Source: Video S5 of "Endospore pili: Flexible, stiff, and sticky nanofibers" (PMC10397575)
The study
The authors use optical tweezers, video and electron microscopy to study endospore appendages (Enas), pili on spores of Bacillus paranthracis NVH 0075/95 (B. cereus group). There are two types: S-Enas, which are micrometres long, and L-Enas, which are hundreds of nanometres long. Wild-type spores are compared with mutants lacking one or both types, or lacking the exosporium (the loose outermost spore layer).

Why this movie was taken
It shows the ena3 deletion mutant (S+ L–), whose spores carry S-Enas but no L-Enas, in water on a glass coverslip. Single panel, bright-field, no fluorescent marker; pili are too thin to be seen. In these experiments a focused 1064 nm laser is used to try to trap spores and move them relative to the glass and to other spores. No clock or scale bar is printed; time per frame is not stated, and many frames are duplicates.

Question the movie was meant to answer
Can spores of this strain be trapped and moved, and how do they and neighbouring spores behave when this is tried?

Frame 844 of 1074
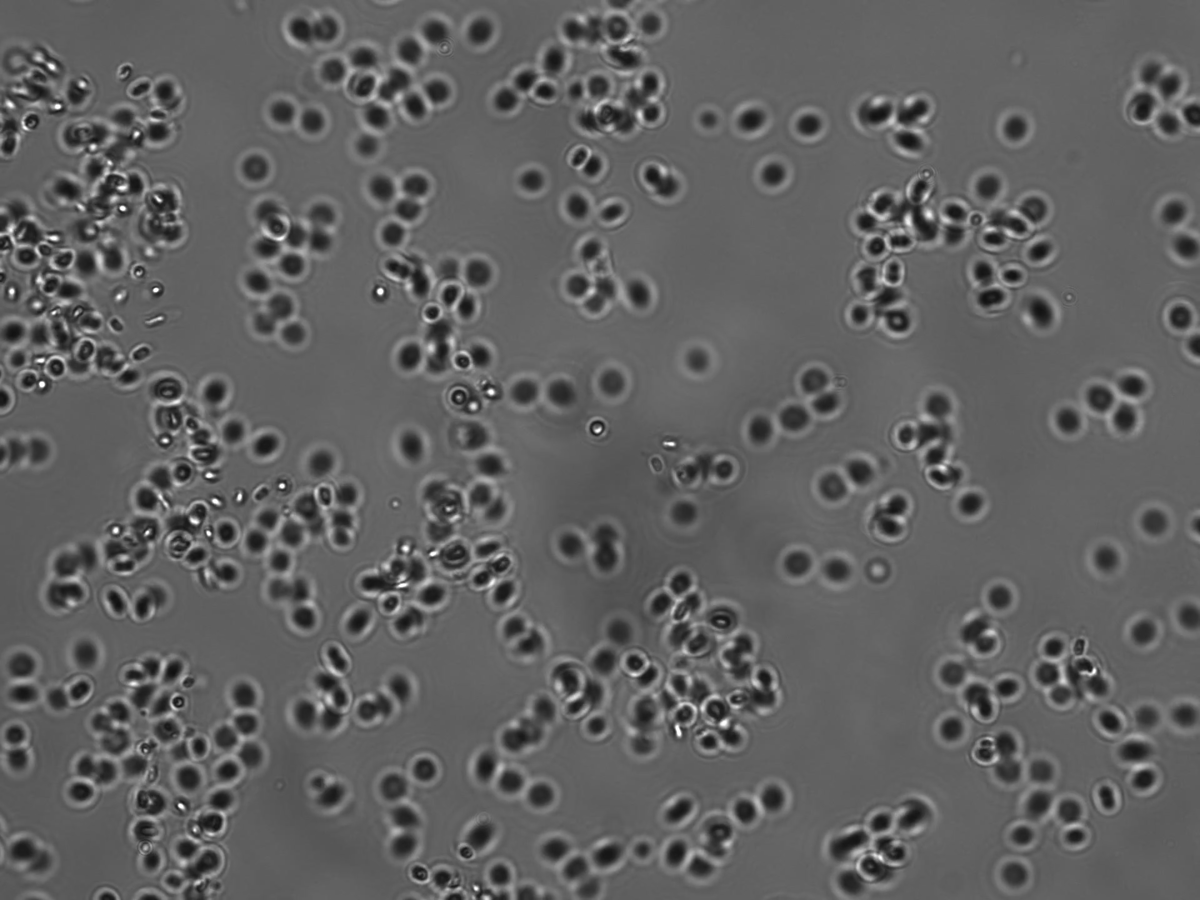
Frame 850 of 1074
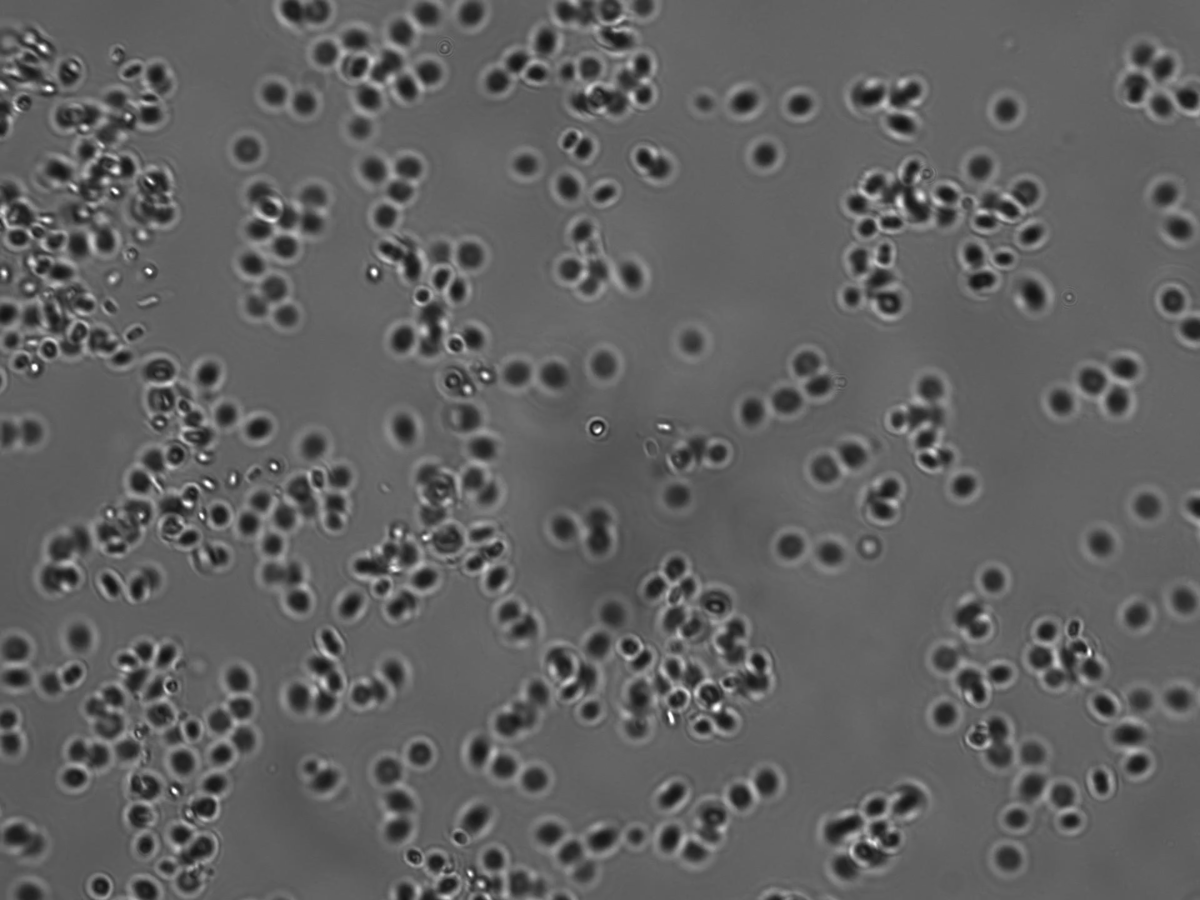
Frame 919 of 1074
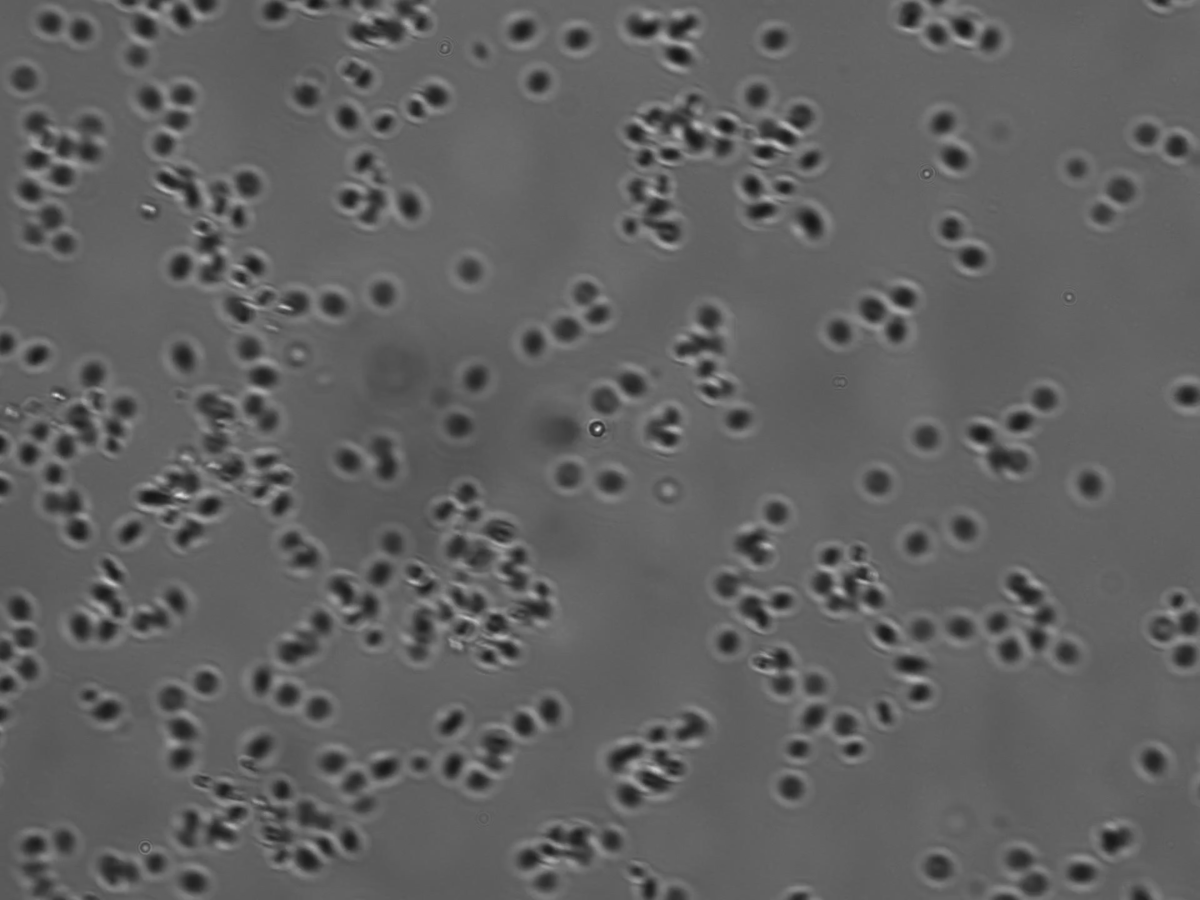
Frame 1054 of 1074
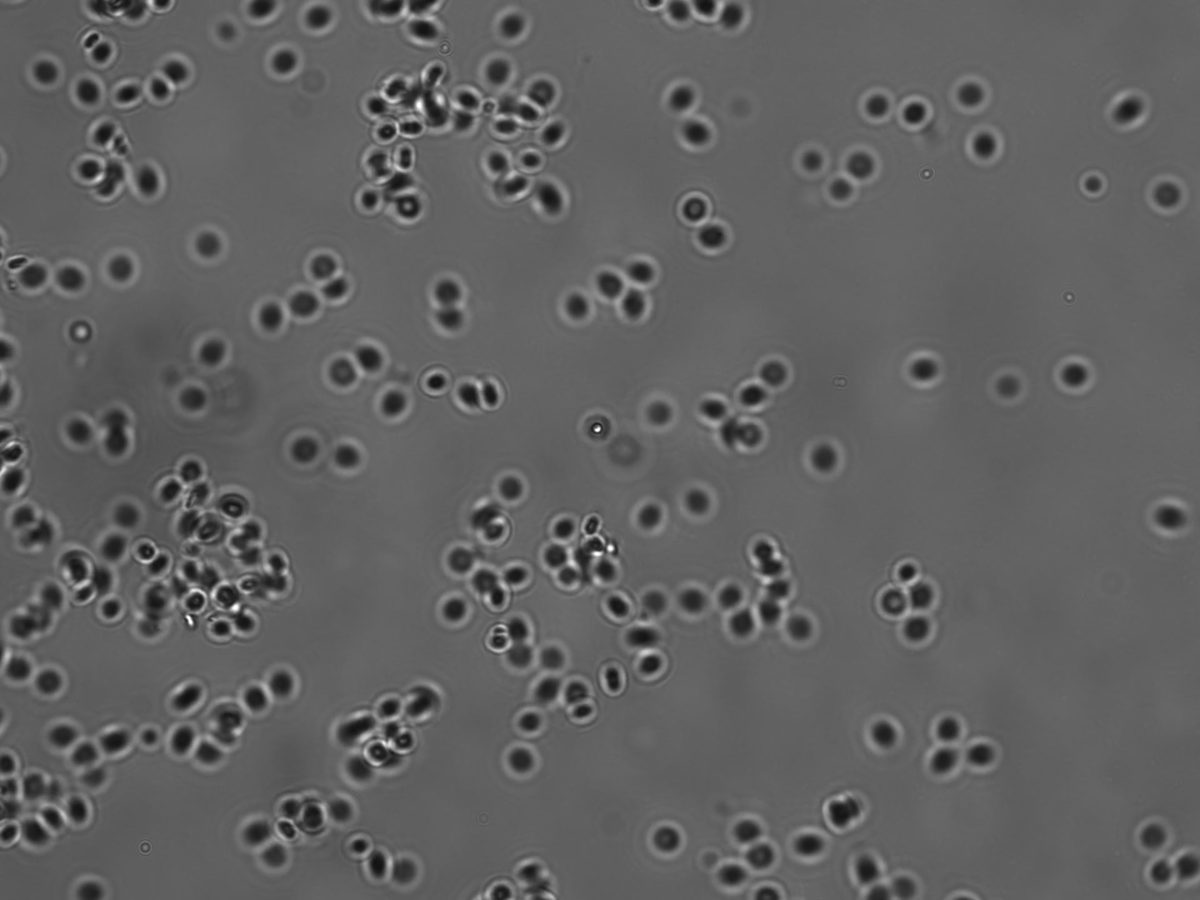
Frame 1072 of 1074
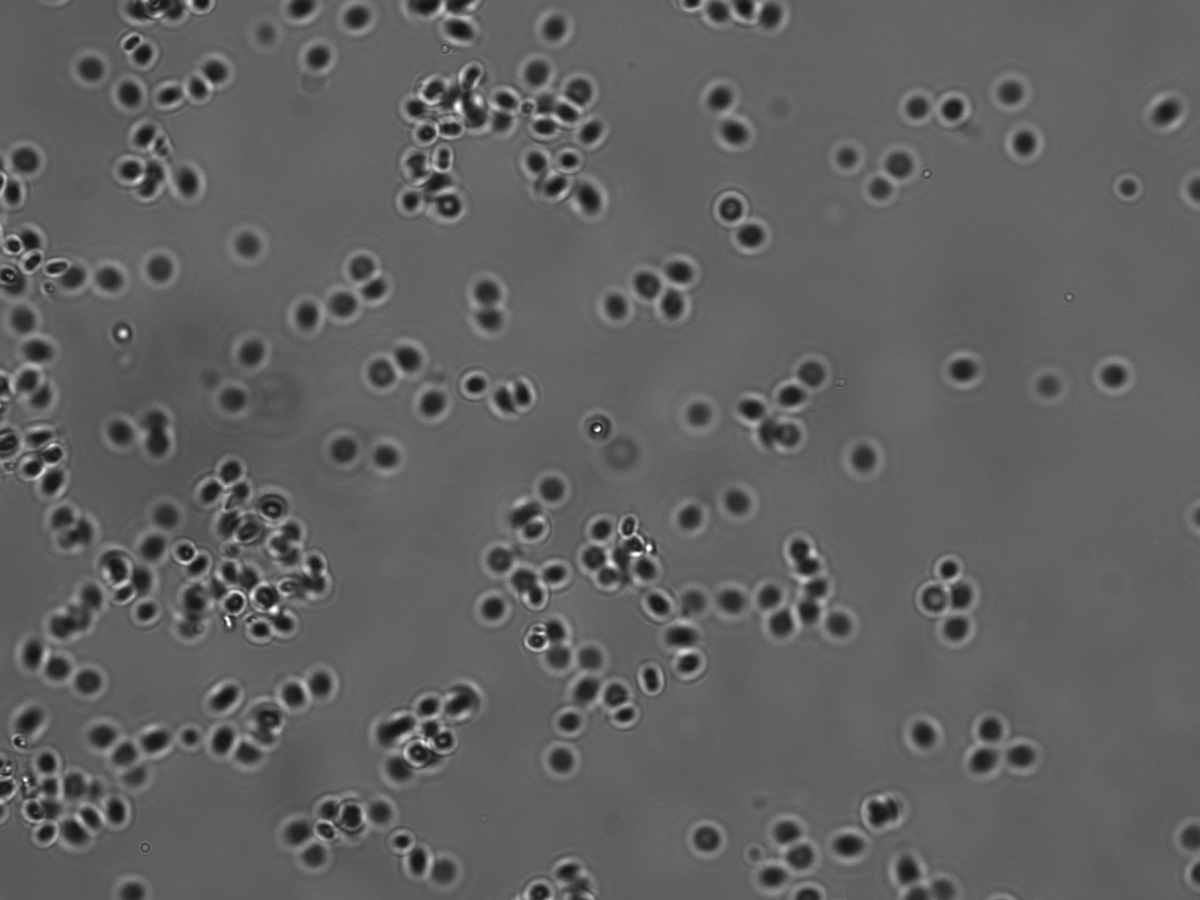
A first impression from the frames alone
A cluster is drawn into a gapped, bead-like leash that lengthens, turns and breaks. Seen: at 949 and 980 small bodies and tilted spores line up from the anchored cluster to the held spore. The line is longer at 980 and points a new way, and by 1010 it is split into an anchored part and a part near the trap. Known: gradient forces act only over roughly a spore diameter around a tight focus, and this strain has micrometre-long S-Enas but no L-Enas. Inference: a line several diameters long with visible gaps suggests force passed from spore to spore through unseen slack links. The bodies nearest the trap look smaller than spores, so some may be spores at another height, or fragments. Exosporium strands, or serial capture with light pressure, could give the same line.

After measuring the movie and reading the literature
Trapped spore pulls out a linked spore string
In one event, a bacterial spore held by a laser pulled a string of neighbouring spores off an anchored clump as the glass slid away, until one gap gave way and the freed spores sprang back; the source paper already describes such "pearl strings" in this video.

Two tests are missing and cannot be run on these files: switching the laser off during the stretch, and scoring S- strains for strings. The co-movement score meant for the second failed and was unspecific. What follows rests on one event in one S+ L- movie.

The observation is real. After the stage stops at frame 925, a spore is held at the focus and by 929 three further bodies line up behind it, leading back to an anchored clump. The line stands still until 965. As the stage then carries the glass 145 px past the trap, body D stays 67 to 76 px from the trap and so moves 73 px in x and 38 px in y over the glass, while anchor G stays within about a pixel. D is the top mover of 188 tracked spores; 95% moved less than 6 px. F and E follow. The first reader's idea that gaps grow is only partly right: near links stay at about 17-26 px, while E-F opens to 43 and E-G to 64 px. At 1005-1007 the C-D link fails. D, F and E then move back 28, 24 and 19 px in x, three of the four largest displacements among 193 spores with median near zero.

Three results limit this. One unrelated spore moved about 20 px in the same interval, so E's return alone proves little. E-G did not close after release, so the return is not simply toward G. The near links are short enough that exosporium contact could contribute.

A linked train is the best account, because bodies 76 to 143 px from the focus move in order with the pull and go back when a link fails. That the links are S-Enas is inferred: no pili are visible. The small bodies are probably whole spores near the focal plane.

Of five other movies opened, two show gapped strings by eye, both in the extra-long S-Ena strain: mmc8 and mmc7, where two small bodies keep their place beside the trap as the background changes. The other three were too dense.

The source paper already states that S+ L- spores form a "pearl string" in Video S5, assigns it to S-Enas because it was never seen in S- L+ or exp- spores, plots spacing for WT and the extra-long mutant, and reads force drops in WT as detaching elastic tethers. What is left is one event described link by link, with a slow return that might hint at extra tethers but is untested.

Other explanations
1. Direct optical pull or serial capture (0.04). For: the first spore was about 40 px from the focus when last seen free, and C and B end in the trap. Against: D, F and E move 76-143 px from the focus, in order, and go back when C-D fails.
2. Flow from stage motion or heating (0.03). Against: median displacement of tracked spores near 0 and 95th percentile 5.5 px. Limit: many neighbours may be stuck to the glass, and one unrelated spore moved about 20 px.
3. Exosporium contact or strands as the links (0.15 as link identity, not exclusive of the train). For: the near links are short. Against: the E-F and E-G gaps (about 4 and 6 um, inferred), and the paper's report that S- spores with an exosporium form no trains.
4. Radiation pressure causing the recoil (0.03). For: the motion is away from the trap. Against: the laser geometry did not visibly change, and D is already 76 px away. No laser-off test.
5. Small bodies are fragments (0.05). Against: the look of C at 1007-1015.

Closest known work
PMC10397575 (opened; source, nearest): the same pearl string in the same strain and video, with elastic tethers and force drops in WT. Left over: only the frame-by-frame account of this one event. PMC12628813 (opened): restates S-ENA longer-range interaction and tethered WT spores; cites Jonsmoen et al. 2024 (Environ Microbiol 26:e16678), which I did not find among the search results and did not read. PMC12921279 (opened): only cites aggregation work in the passages read. PMC4806873 and PMC3683016 (search results only, not opened): pilus mechanics in other bacteria.

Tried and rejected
Two scripts printed nothing; the first was rerun with success. A co-movement score around the trap was meant as a cross-strain control and failed: near mean 0.09 against -0.02 elsewhere in the main movie, 20 of 214 moving pairs above 0.4. Only 4 of those 20 fall in this event, and some others (275-281) fall where the trap is empty, so it is not specific. In mmc7 it was 87 of 356, with a raised background (0.09). It found no usable stage moves in mmc3, 8 pairs in mmc4 (none above 0.4) and did not reach mmc5. Not used as support or as a negative control. Crops in mmc3-mmc5 were too crowded. A dim spot stays at the focus with no spore, so spot presence alone does not prove capture.

